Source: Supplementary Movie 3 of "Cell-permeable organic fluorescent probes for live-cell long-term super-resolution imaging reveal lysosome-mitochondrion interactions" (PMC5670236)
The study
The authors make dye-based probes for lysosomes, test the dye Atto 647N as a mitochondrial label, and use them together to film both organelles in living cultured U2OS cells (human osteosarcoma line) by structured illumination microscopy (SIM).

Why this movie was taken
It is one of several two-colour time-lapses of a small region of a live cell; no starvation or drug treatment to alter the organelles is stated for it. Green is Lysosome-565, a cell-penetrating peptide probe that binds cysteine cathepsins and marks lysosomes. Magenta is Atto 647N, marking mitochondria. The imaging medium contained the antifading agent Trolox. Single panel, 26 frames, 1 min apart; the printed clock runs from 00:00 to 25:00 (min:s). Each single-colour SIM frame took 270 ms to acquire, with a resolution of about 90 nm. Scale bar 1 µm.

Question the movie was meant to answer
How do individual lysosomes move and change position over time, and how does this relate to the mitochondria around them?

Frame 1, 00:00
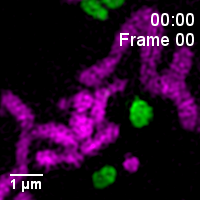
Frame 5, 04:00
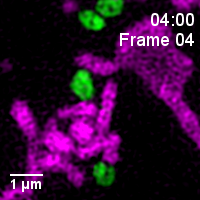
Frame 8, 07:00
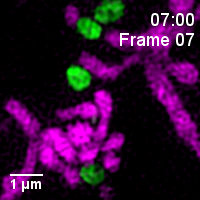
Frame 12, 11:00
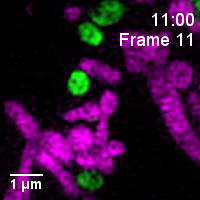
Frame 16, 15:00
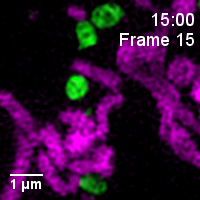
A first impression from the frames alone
A lysosome relocates into the site where a mitochondrial connection opens in the same minute. Seen: at 02:00-03:00 the upper tubule looks continuous with the tangle. At 04:00 the connection is gone, the bright lysosome has left its old place and a matching one lies at or near the new gap about 1.9 µm away, and the upright tubule now stands as a distinct free-ended tubule. Established: lysosome contacts can mark mitochondrial fission sites in mammalian cells. Inference: the passing lysosome may have marked a division, pushed apart a loose contact, or moved into space opened by an independent event. The coincidence is notable because the only large lysosome displacement and this separation fall in the same one-minute interval.

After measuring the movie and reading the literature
Lysosome jump coincides with mitochondria separating
Once, in one movie, a lysosome hopped about 2 µm past a spot in the same minute that two mitochondria which had looked joined there came apart, but the movie cannot show that they were truly joined or that the lysosome parted them.

This is one event in one movie, with no repeat in three others opened. The tests that would decide it, membrane continuity, a division marker, depth and faster sampling, cannot be run here.

Both halves are in the pixels. The lysosome moves 63 px, about 1.9 µm, between 03:00 and 04:00; its other 24 steps are under 12 px. Size, brightness and the paper's own label say it is the same lysosome. In that minute the magenta bridge between upper tubule and tangle falls from 101 to 35 grey levels at its weakest point, the largest of 25 changes. Drift and focus do not explain it.

The wording needs narrowing. A seam separates the two mitochondria in frames 1-2, and only frames 3-4 look bridged. The bridge is about half as bright as its ends, mostly below continuous tubules but overlapping their lowest value, so touching is likelier than fusion without fusion being excluded. The upright tubule already existed. After the jump the lysosome's edge is 0.5 µm from the gap, though close to the former neck.

Did it part them? In favour, its straight path crosses the neck, and this split is the closest to any lysosome among those I counted. Against, the frame-5 gap is 0.14-0.23 µm, far narrower than the roughly 0.8 µm lysosome, and the upright tubule still lies across the path. Passage above or below is plausible. In Movie 6 a lysosome crosses a mitochondrial elbow and the tubule stays whole, as Fig. 4c also shows. In Movie 4 one overlaps an arm without cutting it. The same pair later parts again while the lysosome is still, and 7-9 of 25 intervals contain a split somewhere. Splits within 0.5 µm of a lysosome number 0 of 8, 0 of 13 and 0 of 10 at three thresholds; their distances do not differ clearly from chance, although one threshold leans that way (P = 0.07, 0.26, 0.81).

My preferred reading (65%) is loss of a brief apposition during a lysosome pass. Mechanical parting (15%) and lysosome-marked division (8%) remain open. The cause is untested.

Fig. 3a displays both time points and the text describes the rapid move and later adhesion, but not the separation. Supplementary Table 2 confirms the 60 s interval. The nearest work I opened documents lysosomes at 43 of 73 real divisions. What is left as new is a single ambiguous coincidence, so I score it low.

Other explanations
1. Passing lysosome displaced a loose contact: about 15%. For: its straight path crosses the neck, which cleared. Against: the gap in frame 5 is 0.14-0.23 µm against a lysosome about 0.8 µm wide (from area), and the upright tubule still lies on that path (190 at (105,95)), so passage above or below, or a gap that reopened and narrowed, is needed. Untested: z position.
2. True division marked by lysosome 1: about 8%. For: lysosomes present at 43/73 divisions in HeLa. Against: its edge is 28-37 px (0.8-1.1 µm) away in frames 1-4 and a seam existed earlier. A contact in the unseen minute cannot be excluded. Untested: Drp1.
3. Transient fusion then fission, no lysosome role: about 9%. For: a brief join-and-part pattern is known. Untested: content mixing.
4. Artefact (drift, focus, wrong lysosome): about 3%. Against: checks. SIM texture and display saturation (up to 5.6% of mitochondrial pixels) limit reading of the neck. Light stress reshaping mitochondria is a possible background cause: the paper shows marked swelling without Trolox, and the number here is untested.

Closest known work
Nearest, opened: PMC8429648. Lysosomes at 43/73 mitochondrial divisions in HeLa; ER contact came first in about 91% of lysosome-positive ones; 3/100 contacts led to fission. Same: lysosome near a mitochondrial separation. Differs: real divisions with several markers and the lysosome present at the site before the cut. Left as new here: only a single fast pass coinciding with loss of an apparent join, cause untested.
PMC5679753 (opened): encounters with a motile foreign body constricted mitochondria and 60% of such cases (n = 23) divided in 1-5 min; needs DRP1. Same: moving object meets mitochondrion. Differs: not a lysosome.
PMC3359327 (opened): fusion followed by fission within a minute in HeLa and MEF. Same: brief joining and parting. Differs: no lysosomes.
PMC9314359 (not opened; abstract): forced contacts induce fission.
Wong et al. 2018 on RAB7 and lysosome-marked fission was not readable (a check tried a remembered id); a lead only.

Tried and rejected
Drift, defocus, duplicated frames: rejected. Different lysosome: unlikely. 'Crossing cuts' as a rule: not supported; in Movie 6 the elbow's weakest point is 39 before crossing, 73 in frame 2, 66-74 in frames 3-7 and 66-71 in frames 9-15 (frame 8 reads 8 because the seed fell on background), and the tubule is visibly whole; those cells were starved. 'Splits cluster near lysosomes': not shown, small samples, threshold-dependent, though the same measure detects the event at all three thresholds. Jump size in other movies: 0 of 21 automatic tracks moved 1.9 µm in 60 s (largest 1.53), but this does not count because the tracker drops steps over 20 px and so loses fast lysosomes. The 1-in-25 coincidence is not used as a p-value because the event was chosen after looking.

